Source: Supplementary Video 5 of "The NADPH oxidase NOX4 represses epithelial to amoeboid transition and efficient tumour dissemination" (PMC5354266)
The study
The authors alter the level of NOX4, an enzyme that produces reactive oxygen species, in human hepatocellular carcinoma cell lines, by silencing or overexpression, and test what this does to cell adhesion, shape, migration and invasion.

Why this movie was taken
It is the overexpression half of a pair. SNU449 human hepatocellular carcinoma cells were infected with a lentiviral vector carrying human NOX4 and selected with blasticidin; the control cells, carrying an empty RFP vector, are in a separate movie (Video 4). Cells were seeded on top of a thick layer of collagen I/Matrigel and filmed by time-lapse video microscopy with a 10x objective. Individual cells in such movies were tracked by hand for speed and distance. The view is a single greyscale transmitted-light panel with no fluorescent marker shown; the opening frame is labelled "SNU449 +NOX4". The frame interval, total duration and scale are not given.

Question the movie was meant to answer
How do SNU449 cells overexpressing NOX4 behave and move, if at all, on a soft three-dimensional matrix?

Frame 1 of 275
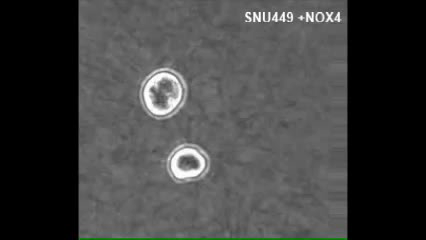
Two SNU449 liver carcinoma cells sit on a thick bed of collagen I and Matrigel, each carrying extra NOX4. NOX4 is a membrane-embedded oxidase that, in other work, is largely constitutively active and releases mainly hydrogen peroxide, so its output follows its abundance. That peroxide can reversibly oxidise phosphatases and other regulators upstream of Rho GTPases, actomyosin and integrin adhesions. To crawl on such a soft matrix, a cell must either grip fibres through integrins, push out actin-driven protrusions and pull with myosin II, or move in a rounded, weakly adherent, bleb-driven way. The experiment asks which of these, if any, remains available when NOX4 is raised; the empty-vector control is in a separate movie.

At this moment both cells are round and unpolarised, with smooth margins and no lamellipodium, elongated protrusion or obvious bleb. The strong bright rim of transmitted-light contrast fits thick, nearly spherical bodies that have not flattened onto the gel. They lie apart, with no cell-cell contact. Cortical tension probably outweighs adhesion for now, but one frame cannot say whether they were only recently seeded, adhere poorly because of NOX4, or, less likely for both at once, are rounded for mitosis. Nor does it show whether they can move.

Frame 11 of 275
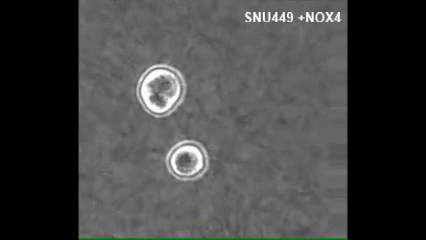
Both cells stay rounded and remodel themselves without crawling. The lower cell starts slightly angular, with a flattened edge, and evens out into an almost perfect circle, its dark interior becoming round and central. This is what a contractile actomyosin cortex under uniform tension would produce if few adhesions held the edge out, so the cell is probably losing asymmetry rather than starting to spread. Rolling or tilting on the gel could give part of the same change.

The upper cell keeps its slightly oval outline while its dark internal regions shift and separate, suggesting that its contents are rearranging or that the whole body is turning. Either way, no lamellipodium, elongated protrusion or distinct bleb forms at either margin. Most of the small displacement is shared with the marks in the matrix, so it is drift of the gel or stage and not migration. Without a frame interval, this could still be a pre-spreading phase, and NOX4's role remains open.

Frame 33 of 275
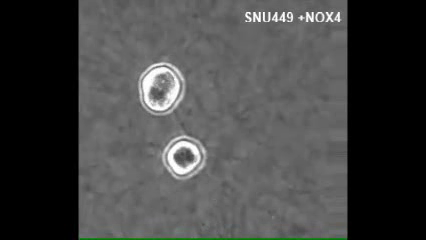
Both cells keep deforming without polarising or crawling, so their cortex is mechanically active even though neither has spread. The lower cell loses its near-perfect circle for a broader, blunt-cornered outline, while its dark interior becomes lobed and then compacts again. The upper cell lengthens, then shortens and gains a shallow indentation on one flank as its two dark regions merge and re-form. Uneven actomyosin tension, shifting around the cortex, would produce such reversible changes; rolling could contribute. The lower cell's earlier rounding was therefore a passing shape, not a lasting loss of asymmetry.

A faint line also emerges in the gel between the cells, persisting and sharpening. It may be a collagen strand drawn taut, which would mean at least one cell grips and pulls the matrix while round; a very thin protrusion or a focus change is also possible. The cells barely change their spacing, so any traction is not yet producing migration, and its dependence on NOX4 cannot be judged here.

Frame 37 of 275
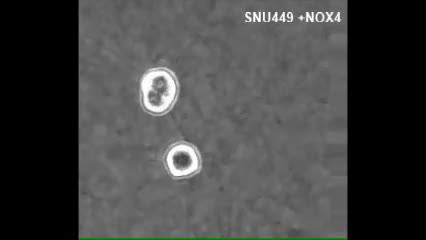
The two cells stay round and in place while each gains a sharper asymmetry, as if cortical tension or local anchorage were holding particular parts of the edge. The lower cell builds a blunt corner beside a flattened side, facing away from its neighbour. The upper cell keeps its shallow flank indentation, and its dark interior resolves into two distinct lobes. A locally stiffer cortex or a few attachments to the gel could do this; neither is labelled. So few new images fall in this interval that it cannot show whether the asymmetry lasts. The lobes could be two nuclei, a lobed nucleus or other dense contents.

Both cells seem to shrink abruptly and together, but their bright rims thin and the gel texture changes at the same moment, so this is mostly a focus shift, not contraction or water loss.

The faint line between them survives that shift, making a pure focus artefact less likely, though a strand and a thin protrusion remain indistinguishable. Their spacing holds, and neither extends a lamellipodium, so there is still no migration.

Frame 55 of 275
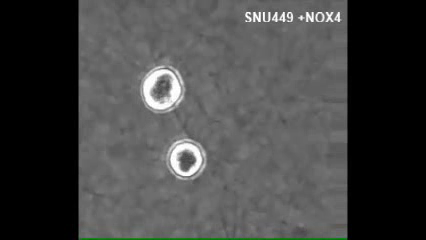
Both cells relax back toward round, so the lower cell's corner and the upper cell's dent were again reversible shapes, not a step toward polarity. The lower cell loses its blunt corner gradually; a small bump or notch appears briefly on that flank before the margin smooths. The upper cell fills out its indentation and shortens from an oval to a nearly circular body. Cortical tension evening out, or a weak attachment letting go, could do this. The upper cell's two dark lobes merge into one irregular mass, which weakens the case for two fixed, separate nuclei, although turning could overlap them.

The line between the cells grows more distinct and now nearly bridges them, with a similar faint streak in the gel beside it. This favours collagen strands being aligned by traction, as contractile cell pairs do in other collagen gels, though focus may contribute and a thin protrusion remains possible. The cells keep their spacing and shift with the gel marks, so any pulling still produces no migration.

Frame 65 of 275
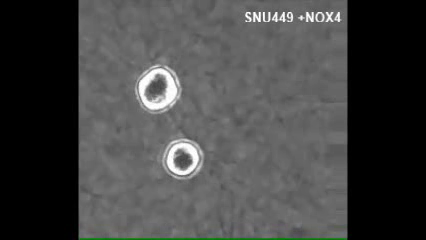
The two cells now behave differently: the upper cell becomes angular again while the lower one stays nearly circular, so each cortex is probably regulating its tension on its own. The upper cell lengthens slightly, regains a shallow dent on one flank and ends as a blunt-cornered, diamond-like body. Local contraction or a few weak attachments could shape it this way, and partial rolling could add to it. The lower cell holds its margin while its dark contents go from lobed and ragged-edged to compact, which fits internal rearrangement or turning without a change in cell shape.

The line between the cells fades by roughly a quarter rather than tightening further, which weakens my earlier case for growing traction along a collagen strand. The gel elsewhere keeps its texture contrast, so a general focus change is an unlikely cause; a strand that slackened or tilted locally would fit better. The line is still well above the gel background. Spacing is essentially unchanged and the small displacement is largely shared with the gel. Neither cell extends a lamellipodium, so shape activity still does not become migration.

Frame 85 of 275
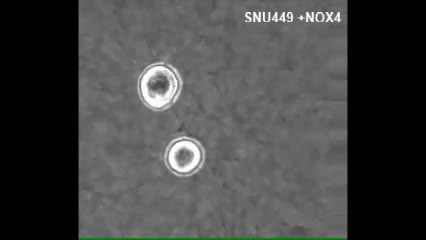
Both cells go through another round of reversible deformation and end nearly round, so cortical tension still dominates over any lasting grip on the gel. The upper cell first exchanges its diamond shape for a single blunt corner on its outer flank, then smooths into a slightly oval body. The lower cell briefly becomes oblique and angular before recovering its circle. Tension that shifts around the actomyosin cortex fits this, though rolling could contribute.

Late on, the upper cell's dark contents spread and become granular, and a thin inner arc appears along one flank. This may be a surface fold or cytoplasm drawing away from the cortex; it is not a clear bleb. The lower cell's interior pales over the same period, so focus probably contributes.

The line between the cells remains faintly visible for most of the interval, so its earlier fading was not a clear loss of a strand. Their spacing is unchanged and both drift with the gel, without lamellipodia or migration.

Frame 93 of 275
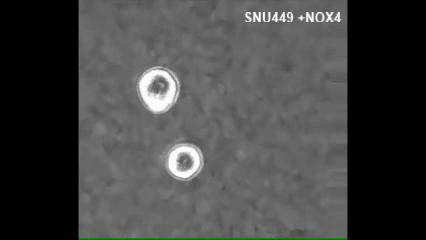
The upper cell becomes asymmetric in a new way, tapering into a blunt, pear-shaped end roughly toward its neighbour while its dark contents stay at the opposite end. The taper is slight at first and pronounced by the end of the interval; too few new images fall in between to say whether it was held. A cortex contracting more strongly around the rest of the body, or a weak attachment holding that end, could produce it; a tilted body could look similar. It is too broad for a thin protrusion, and no lamellipodium follows. The lower cell turns oblique and then regains its circle, so its change is again reversible.

Early on, both cells appear to shrink as their rims thin and the gel texture changes, which is mainly refocusing. The upper cell's inner arc and the line between the cells vanish in that step. I should therefore give less weight to the arc as a fold, and to the line as evidence of traction. Spacing barely changes, and neither cell clearly migrates.

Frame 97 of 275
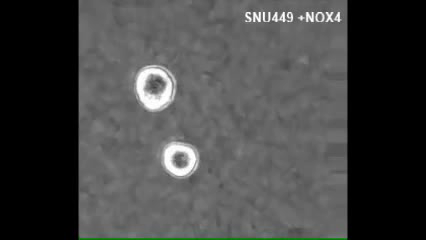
Both cells stay round, but each continues to reshape its edge, so the cortex is active without producing polarity. The upper cell partly gives up its pear shape: its tapered end broadens and blunts while the body stays slightly oval, and its dark contents remain at the far end. As this happens, a small kink sharpens on the flank beside the taper, then softens. It could be a local cortical pinch or a weak attachment tugging the membrane; a slight turn of the body would look similar. It does not grow into a bleb or a protrusion.

The lower cell first widens sideways, then gains a blunt corner on its outer flank with a flattened, oblique edge facing its neighbour. This resembles its earlier corner, which later relaxed, so uneven cortical tension remains the likeliest explanation.

Both cells shift the same way, mostly along with marks in the gel, and keep their spacing. Neither shows clear migration.

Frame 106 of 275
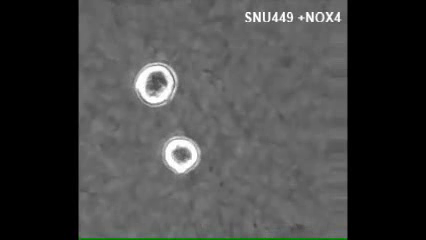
Both cells shift their asymmetry to new places on the edge, which suggests that cortical tension or weak anchorage keeps redistributing instead of setting up a lasting front and rear. The upper cell gradually gives up its blunt taper and becomes almost circular, while its dark contents spread into the paler end and sit more centrally. At the very end it gains a small, sharp corner on its outer flank.

The lower cell keeps its oblique edge toward its neighbour at first, then rounds that side while a point forms on the opposite side and narrows into a small nipple. A local cortical pinch or a single attachment holding the membrane could make such a point; a small bleb is possible, though its tapered form fits less well. Rolling could also have carried the earlier corner there.

Neither point lengthens into a protrusion. The cells keep their spacing and move largely with the gel, so there is still no clear migration.

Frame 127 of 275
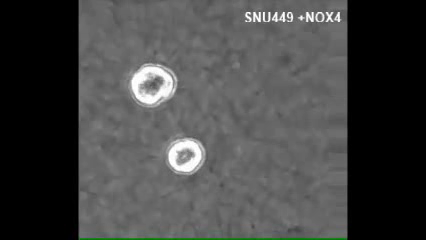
The two cells stay round but diverge in shape, and each shifts slightly relative to the gel, in opposite directions. The lower cell keeps its nipple and narrows it to a sharp tip, then loses it within a few frames and becomes smooth-edged. A tip that persists and sharpens this way fits a membrane tether at a weak attachment better than a short-lived bleb. As the tip disappears, the cell body moves sideways by a little under a tenth of its diameter while nearby gel marks barely move, as if the attachment had let go. Rolling would also fit, and its dark interior becomes paler and patchy.

The upper cell first loses its small corner, then widens, and a broad lobe becomes set off by a deepening notch on the flank facing its neighbour. Its body moves outward over the same frames, by about a tenth of its diameter. Uneven cortical contraction, perhaps with a broad bleb, could do this. A division furrow is less likely, since the notch is one-sided and the interior undivided. Neither cell polarises or makes a lamellipodium, so this is repositioning and not sustained migration.

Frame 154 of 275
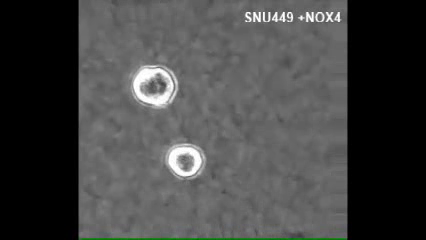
Both cells even out their cortex and then deform again, the lower cell at new sites and the upper cell back on the flank it had just smoothed. The upper cell keeps the notch toward its neighbour for about the first third of the interval, loses it as the broad lobe merges back into the body, then gains a blunt corner on the same flank late on. Cortical relaxation or retraction of a broad bleb fits the loss, and the vanished notch argues further against a division furrow. The return to the same flank suggests a weak attachment or fold there, more than tension shifting at random. Its dark contents become larger, darker and lobed, through rearrangement, turning or a slight focus change.

The lower cell lengthens slightly, becomes oblique and then widens across its former long axis, as its patchy interior gathers into a compact, central mass. Shifting tension could do this, though rolling remains possible. Its earlier sideways shift does not continue, which suggests a single slip, not the start of migration. The cells end slightly farther apart, but nearby gel marks shift with the lower cell, so gel movement probably accounts for most of this. Neither cell spreads or forms a lamellipodium.

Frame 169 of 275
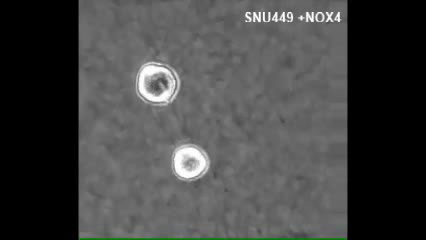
Both cells keep working their cortex from a rounded state, and the upper cell now holds one deformation longer than most. The blunt corner on its flank facing its neighbour persists throughout and sharpens into a small kink, while the dent on its opposite side fills out and the body becomes rounder. Persistence at one site fits a local cortical pinch or weak attachment better than randomly shifting tension, though a surface fold would look similar. The lower cell goes from a wide oval to an oblique shape, then develops a blunt point on its outer flank; its dark interior shrinks and pales, probably through turning or rounding up in height.

The cells move apart by about a tenth of a diameter, mostly because the lower cell shifts away from its neighbour. The gel beside each cell moves by the same amount, so this is movement over the matrix and not stretching of the gel. Rolling or a released attachment could produce it as well as crawling. Faint streaks reappear in the gel between the cells, so aligned or strained collagen remains possible, though they are barely above background, and any pull is not drawing the cells together. Neither forms a lamellipodium or migrates persistently.

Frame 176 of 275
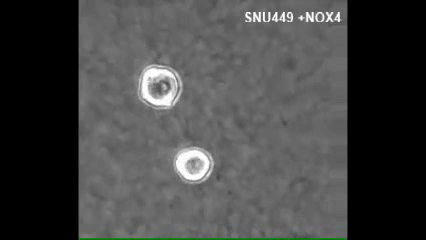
The upper cell keeps its kink on the flank facing its neighbour and adds a second corner farther along the same side. Its edge is therefore probably held or pinched at more than one place while the cortex between them flattens under tension. The kink widens into a blunt corner by the end, and a shallow dent forms on the far side. Its longer life still favours a weak attachment or stable pinch over randomly shifting tension, although a surface fold remains possible. The faint gel streaks run from near this kink toward the lower cell, which would suit a strained collagen strand, but they stay barely above background.

The lower cell goes from pointed to roughly triangular, then relaxes into a wide oval as its dark contents round up, so its point was another reversible deformation.

Both cells move by about the same amount as the gel marks and keep their spacing. Their shape changes still produce neither spreading nor migration.

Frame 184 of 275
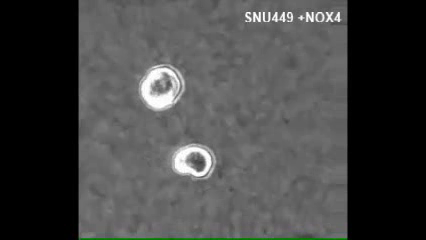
The lower cell breaks its symmetry abruptly. It stays nearly circular for most of the interval, then indents on the flank facing away from its neighbour, and the dent deepens into a notch that sets off a broad, blunt lobe. Its dark contents, which had already grown darker and larger, end up on the side opposite the lobe. Local actomyosin contraction squeezing cytoplasm into a weaker region of cortex, as in a broad bleb, would explain this, though turning could contribute. The notch is one-sided and the dark interior undivided, so a division furrow is less likely.

The upper cell flattens its projecting kink and the corners along that side, bulges briefly on its outer flank, then becomes an oval with its contents away from its neighbour. A fine step in the margin remains where the kink was, so a weak hold or surface fold may persist there after the projection is gone. Its body also shifts toward its neighbour by a little under a tenth of its diameter while the gel moves the other way, and the centres draw slightly closer. The lower cell's lobe could, in principle, begin bleb-driven movement, but the lobe carries it nowhere yet and neither cell migrates.

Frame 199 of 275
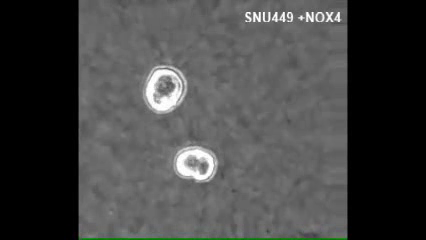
The lower cell redistributes its contents into the lobe it formed earlier, while the notch on its flank persists without deepening much. Its dark mass stays on the far side of the cell at first, then stretches across the body and ends as two lobes with a paler cleft between them, roughly in line with the notch. Cytoplasm and organelles flowing into a broad bleb as its cortex stabilises would fit; a folded or lobed nucleus, or turning, could look similar. Because I discounted division partly for an undivided interior, that argument is now weaker, but the indentation remains one-sided and shallow, so cytokinesis is not established.

The upper cell becomes a smooth oval whose long axis gradually turns, as its dark contents extend a tail toward the end nearer its neighbour. Whole-body turning or internal rearrangement could produce this.

Both cells shift about as far as the gel marks and keep their spacing, so the lobe has not driven bleb-based migration.

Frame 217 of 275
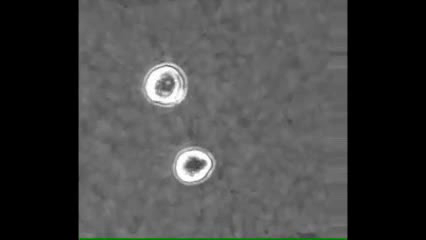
The lower cell undoes its asymmetry without dividing: its notch shallows over the first half of the interval and then closes, while its two dark lobes merge into one compact, ragged mass. Local cortical contraction relaxing as a broad bleb is reabsorbed would explain both changes. They make ongoing cytokinesis much less likely, although turning could hide a cleft and a regressing furrow cannot be strictly excluded. The cell ends with a blunt point on its outer flank, so tension or a weak hold has again moved to a new site.

The upper cell draws in its long axis and becomes nearly circular as the tail of its contents folds back into a central mass, consistent with tension evening out or the body tipping upright. An inner arc becomes clearer along its outer flank, perhaps a surface fold, though optical fringes could look similar.

The centres end nearly a tenth of a diameter farther apart, and both cells contribute. The upper cell's whole body recedes as it rounds, and the lower cell's centre shifts away as its notch closes. Neither cell spreads or travels persistently.

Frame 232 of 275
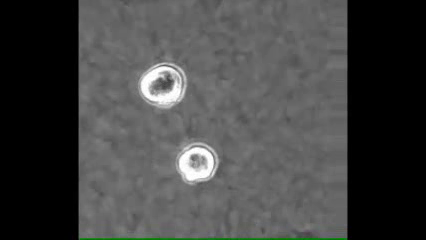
Both cells now push out small, local bulges while staying round, so cortical deformation comes closer to blebbing than before. The lower cell first smooths away the point on its outer flank. It then forms a corner on the flank away from its neighbour, which becomes a rounded bump set off by a small notch. Cytoplasm pressing through a weak patch of cortex would explain this. The cell body also slips sideways relative to the gel by a small fraction of its diameter, roughly away from the bump, so a trailing attachment or rolling is equally plausible. Its dark contents become paler and patchy.

The upper cell flattens and corners on the side facing its neighbour, elongates obliquely, then raises a pale bump there that soon broadens into the margin. This rise and collapse suits a brief bleb, though a surface fold remains possible. Its contents darken into an elongated, lobed mass.

Neither cell makes a lamellipodium. Their spacing holds, so the slip is not yet migration.

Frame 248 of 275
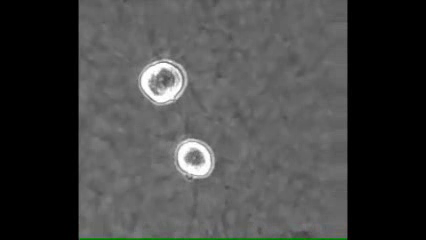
The lower cell finishes its bulge by narrowing it, not by flowing into it. The broad bump tightens into a small knob while the rest of the margin rounds up. By the end the cell is a smooth oval, with only a tiny dark bead outside its bright rim. Cortex reassembling and contracting beneath a bleb would leave a remnant like this; a membrane tether or a shed fragment would look similar. Its patchy contents gather into a compact central mass.

The upper cell becomes rounder but gains a small, persistent nick on the flank facing its neighbour. Its dark mass separates into two lobes, which then partly rejoin, so rearrangement or turning still explains this better than division.

Fine gel streaks sharpen beside the upper cell and beyond the lower cell's bead, reviving the case for strained collagen, though focus may contribute. Both cells shift slightly beyond the gel marks in a similar direction but keep their spacing, so neither yet shows directed bleb-based migration.

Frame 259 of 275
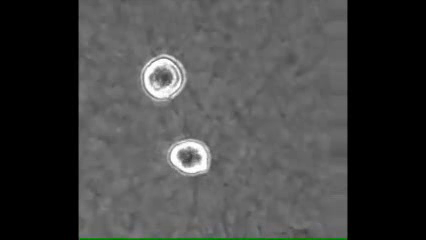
The lower cell loses its tiny outer bead almost at once and moves its asymmetry to a new site: a blunt corner forms on the flank beside the bead's former position and persists. The bead's remnant could have been reabsorbed, been shed or turned out of view. The body then widens and creeps away from the corner by a little under a tenth of its diameter relative to the gel, in several small steps. A weak trailing hold would explain the corner and the shift together, though rolling remains possible. Its dark contents spread into a larger, lobed mass.

The upper cell rounds up as its nick softens late, while its two dark lobes compact into one mass, again arguing against division. Its inner arc sharpens, so a surface fold remains possible, though optical fringes could look similar.

The gel streak beyond the lower cell persists without the bead, so the bead was probably not what held any strained collagen there. The cells keep their spacing, still without lamellipodia or sustained migration.

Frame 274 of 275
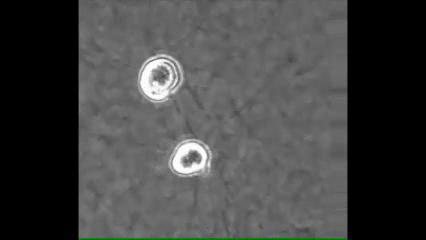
The lower cell blebs more clearly than before, but the bleb travels round its edge instead of carrying the cell forward. The earlier corner disappears as a small, necked knob erupts on the flank away from its neighbour. Over later frames the knob moves by roughly a sixth to a fifth of the circumference, then shrinks to a faint remnant. A bleb migrating around a weakly attached cortex could do this. The elongated dark contents tilt in the same direction, but only by about half as much, so whole-cell turning could carry part of the movement and probably not all of it, unless the contents lag behind the surface.

The upper cell elongates slightly and its nick deepens into a step, while its inner arc becomes more distinct and its contents turn patchy, perhaps as the surface folds. Streaks between the cells sharpen, suggesting strained collagen, though streaks appear elsewhere in the gel too, so focus may contribute.

These NOX4-overexpressing cells thus end the movie mechanically active but rounded, without spreading or sustained migration. Only comparison with the control can attribute this to NOX4.

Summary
SNU449 cells with extra NOX4 remain round on collagen I/Matrigel, where contractile actomyosin cortex probably outweighs adhesion. NOX4-derived peroxide can, in other work, alter Rho GTPase and integrin signalling, but neither is visible here. Times are frame numbers, because no interval is given; the file holds only about 100 different images, each repeated, so a shape unchanged for a few frames is not evidence of persistence.

From frames 1 to 106, both cells repeatedly gain and lose corners, dents and tapers, each reversibly and mostly independently of the other. By frame 127 the lower cell loses a sharp nipple, both cells slip by about a tenth of a diameter in opposite directions, and the upper cell forms a one-sided notch that later disappears. Between 154 and 169 the cells move about a tenth of a diameter apart over the gel, partly reversed by 184. Around frames 184–199 the lower cell makes a broad lobe with a notch and two dark regions; both features resolve by 217 without division. From 217 to 274 bulges become more bleb-like, and the lower cell's last knob moves round its edge. Neither cell spreads, forms a lamellipodium or divides. They end roughly a quarter of a diameter farther apart, partly through gel movement.

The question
The movie answers the descriptive question. These two NOX4-overexpressing cells stay rounded, deform continually and do not migrate persistently. Frames 1, 65, 127, 199 and 274 show rounded bodies near their starting places; the notes for frames 127, 169, 184, 232 and 259 record only small shifts relative to the gel. Bleb-like bulges around 232–274 do not become sustained bleb-driven movement, and rolling could explain some changes.

This movie alone cannot show that NOX4 causes this. In the paired control movie the cells also stay largely rounded and bulge, so rounding is not special to NOX4 overexpression. The control cells are more elongated, with a typical length-to-width ratio of 1.2–1.3 against 1.1 here, and two of them end more than half a diameter closer together. That fits less elongation and movement with extra NOX4, but a few cells per movie cannot establish it. Without interval or scale, speed and distance cannot be stated, and slower spreading after the movie remains possible.

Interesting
1. The upper cell's corner, kink, notch and nick keep returning to the same part of its margin, facing its neighbour (frames 94, 127, 154–176, 248–274), and an inner arc beside it is visible at 85, 199 and most clearly at 274. A weak attachment, a lasting surface fold or a bleb boundary could do this. I am moderately sure of the site and unsure of the cause, since optical fringes could mimic the arc. Confocal imaging of membrane, F-actin and adhesion markers would distinguish these.

2. The lower cell's late knob moves round its edge by frame 274 by a sixth to a fifth of the circumference, while the contents tilt about half as far the same way. A circulating bleb, helped by some turning, fits best; rolling with lagging contents is not excluded. Tracking surface beads and a nuclear label with cortical actin, with and without blebbistatin, would separate them.

3. Streaks beside and between the cells, clear around 33–55 and again at 274, could be collagen strained by rounded cells, implying traction without migration. Confidence is low because the first line vanishes in a refocusing step near 88. Collagen reflection imaging and traction microscopy, comparing control and NOX4 cells before and after actomyosin inhibition, would test this.

